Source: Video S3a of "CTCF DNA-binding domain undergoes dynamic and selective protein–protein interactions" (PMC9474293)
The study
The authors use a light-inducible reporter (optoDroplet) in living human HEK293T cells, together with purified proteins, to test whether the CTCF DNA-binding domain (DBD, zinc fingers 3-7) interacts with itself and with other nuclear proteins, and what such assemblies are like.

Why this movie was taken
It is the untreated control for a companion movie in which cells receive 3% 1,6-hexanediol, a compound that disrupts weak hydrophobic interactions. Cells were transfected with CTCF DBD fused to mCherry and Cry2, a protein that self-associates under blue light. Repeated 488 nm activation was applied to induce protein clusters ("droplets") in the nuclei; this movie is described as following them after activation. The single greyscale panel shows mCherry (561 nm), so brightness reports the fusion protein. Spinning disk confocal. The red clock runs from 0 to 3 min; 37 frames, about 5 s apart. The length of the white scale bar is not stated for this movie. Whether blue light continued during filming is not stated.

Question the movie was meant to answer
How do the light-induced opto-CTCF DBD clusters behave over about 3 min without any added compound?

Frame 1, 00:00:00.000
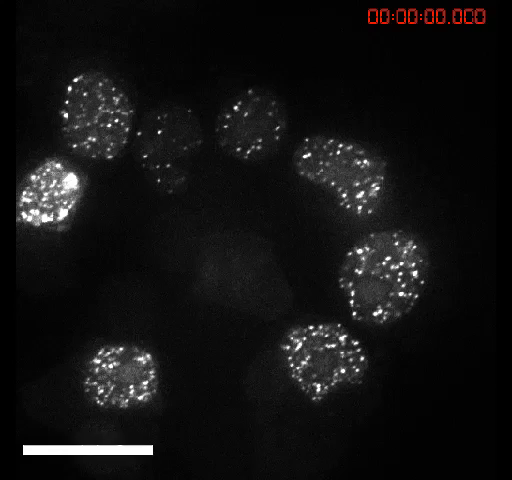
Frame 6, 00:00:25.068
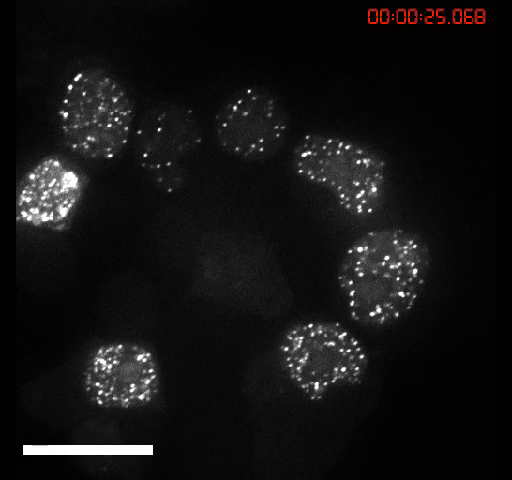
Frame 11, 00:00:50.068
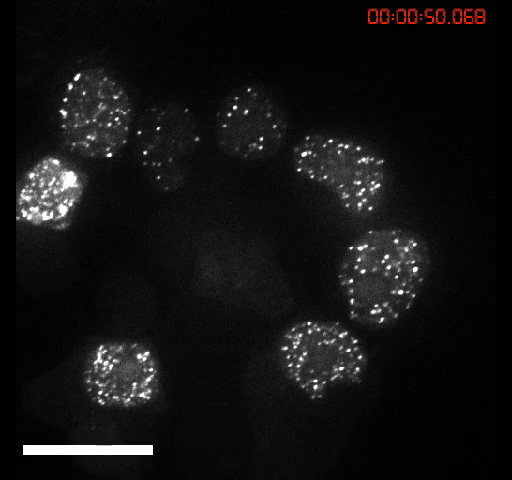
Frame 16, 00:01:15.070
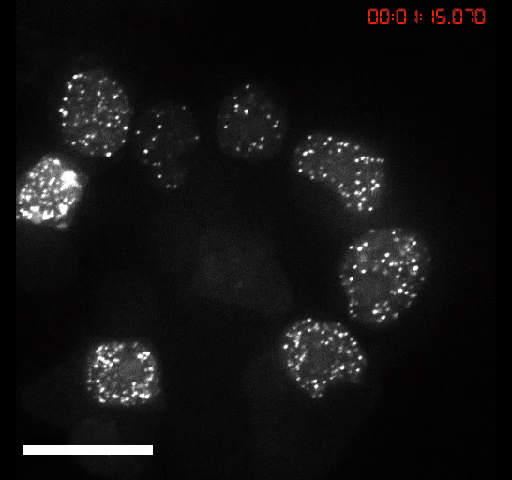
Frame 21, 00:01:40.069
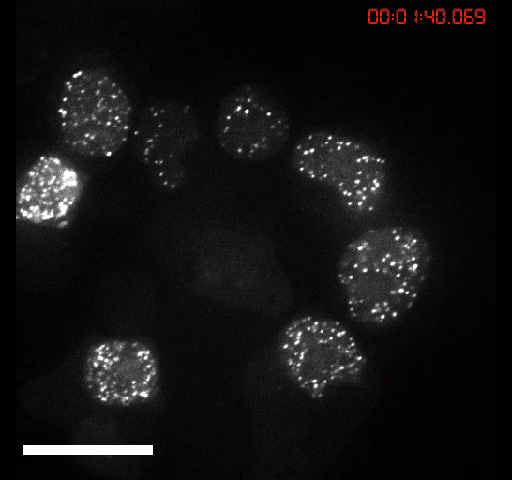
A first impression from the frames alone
The dispersed pool around clusters differs strongly between cells and does not sit at one common saturation level. Seen: the nucleoplasm between puncta is bright in the brightest nucleus, intermediate in the oval, notched and square nuclei, and nearly dark in the dim neighbour, yet all hold bright clusters throughout. Established: in simple one-component phase separation the dilute phase should be similar in every cell above threshold. Inference: these clusters may be heterotypic or DNA-seeded, Cry2 oligomers may set a cell-specific threshold, or activation may be unequal or not at equilibrium. Out-of-focus light and blur from dense puncta could add to the bright nucleoplasm.

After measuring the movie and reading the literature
Protein between light-made clusters follows expression
In seven of seven nuclei followed from before blue light, most of the signal between clumps of this CTCF fragment (roughly 70 to 85 percent) remained, so cells that made more kept more outside clumps, although the cause was not tested and the exact proportionality rests on two dim nuclei.

Missing tests first. No movie shows Cry2-mCherry alone, a mutant, a blue-dose series or a z-stack, so the cause cannot be decided here.

The first reader saw that the glow between light-made clusters differs between nuclei. That is right in 8 of 8 clustered nuclei: 21 to 116 grey levels, 6- to 9-fold after background and 3.6- to 5-fold without the clipped brightest nucleus. Four nuclei are similar to one another. The glow flattens a few pixels from puncta, so lateral blur from neighbours is not its main source.

Video S1 gives the stronger test, because it starts before clusters and each nucleus is its own reference. In 7 of 7 nuclei the dispersed level ends at 0.75-0.87 of its start at 2.4 min and 0.68-0.84 at 10 min. Log-log slope against starting level is 1.03 (0.91-1.15) and 0.98 (0.80-1.16); a common level predicts zero. The untreated movie and mmc10 rank the same way.

The limits matter. Two dim nuclei carry the range. Five brighter nuclei alone give 0.85 (0.73-0.97), then 0.47 (0.13-0.82) by 10 min, with an intercept above zero. So a single shared level is excluded, but exact proportionality is not shown, and a slow approach towards a shared level in bright nuclei is possible. In-focus spots hold only 5-18% of the light, less than the dispersed loss in most nuclei. Haze beside nuclei is 11-23% in six of seven, too little to hide a common level unless axial haze is much larger.

The likeliest cause is ordinary: part of the Cry2 fusion is inactive or not cluster-competent under pulsed light and stays dispersed in proportion to expression. Partial AtCRY2 oligomers fit loosely. Against it, published profiles of other CTCF-DBD cells fall to about half or near zero between clusters. Cry2 alone and basic-residue mutants mostly do not cluster, so the domain is needed. Nucleic acid or partner binding remains open. Hence the reader's inference is partly supported: no common level, but this does not by itself argue against simple phase separation of the active molecules.

The paper does not plot dispersed level against expression for CTCF DBD in the figures opened. Figure 6F does plot cluster area against nuclear intensity for the P53 DBD, where it rises with expression; in seven CTCF nuclei cluster area showed no relation, a small sample. Erdel 2020 is the nearest paper opened. What remains new is a small per-nucleus before/after measurement, and a caution against reading this glow as a saturation concentration.

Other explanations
(1) Heterotypic or nucleic-acid-bound assembly (about 25%): buffering is known to fail; DNA and RNA reduce DBD droplets in vitro; nucleolar areas keep or gain signal in some nuclei; CHD8 or mutant DBD co-expression goes with deeper depletion. No partner or DNA was measured in these movies.
(2) Blur hiding a common low level (about 10%): would need haze near 70% of nuclear light (inference); measured 0.11-0.23 of nuclear signal 6-8 px outside six of seven nuclei, 0.38 in Ddim, and a hole in one bright mmc10 nucleus falls to about 25 against about 115. Axial haze above puncta is unmeasured.
(3) Not at equilibrium (about 10%): mean ratio still drifts down, 0.83 to 0.77, and bright nuclei flatten by 10 min, so a common level could be approached later.
(4) Unequal activation or bleaching (about 5%): ratios similar across the field; nuclear means roughly conserved, except E 63 to 56.

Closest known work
Nearest opened: PMC7163299 (Erdel 2020). Same: Cry2-PHR-mCherry fused to a nuclear chromatin protein, droplet abundance (pixel CV) against per-cell expression, buffering as a test. Different: passages read give no dispersed level relative to each nucleus's own pre-light level. Left as new: that per-nucleus before/after ratio for opto-CTCF DBD in 7 nuclei.
PMC8289413 (opened): models, and cites Riback 2020 for, failure of a fixed dilute level in multicomponent condensates. Same: dispersed pool rises with total. Different: not a light-driven fusion.
PMC12661439 (opened): partial, concentration-dependent AtCRY2 oligomers in HEK293T; not visible clusters.
PMC13604679 (listing only).
PMC5562165 and PMC7733533, ids from memory for Shin 2017 and Riback 2020, were unavailable, so prior description of an inactive dispersed pool in the original optoDroplet paper could not be checked.

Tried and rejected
A check masks collapsed on two nuclei (slopes 0.26-0.29); replaced in a check after viewing outlines. Fixed-mask tracking mis-tracked and was dropped; checks gave empty or truncated output. Twice-edge-haze subtraction sends the dimmest cell to about zero and was not used for slopes. Lower bright mmc10 nucleus (dispersed > mean) makes the 14.5-fold range there unreliable. Cell G overlaps cytoplasm; without it slopes are 1.00 (0.93-1.06) and 0.96 (0.75-1.16). Claim of an exactly constant share: withdrawn after a check. Statement that no figure plots clustered share against expression: withdrawn after Fig 6F.

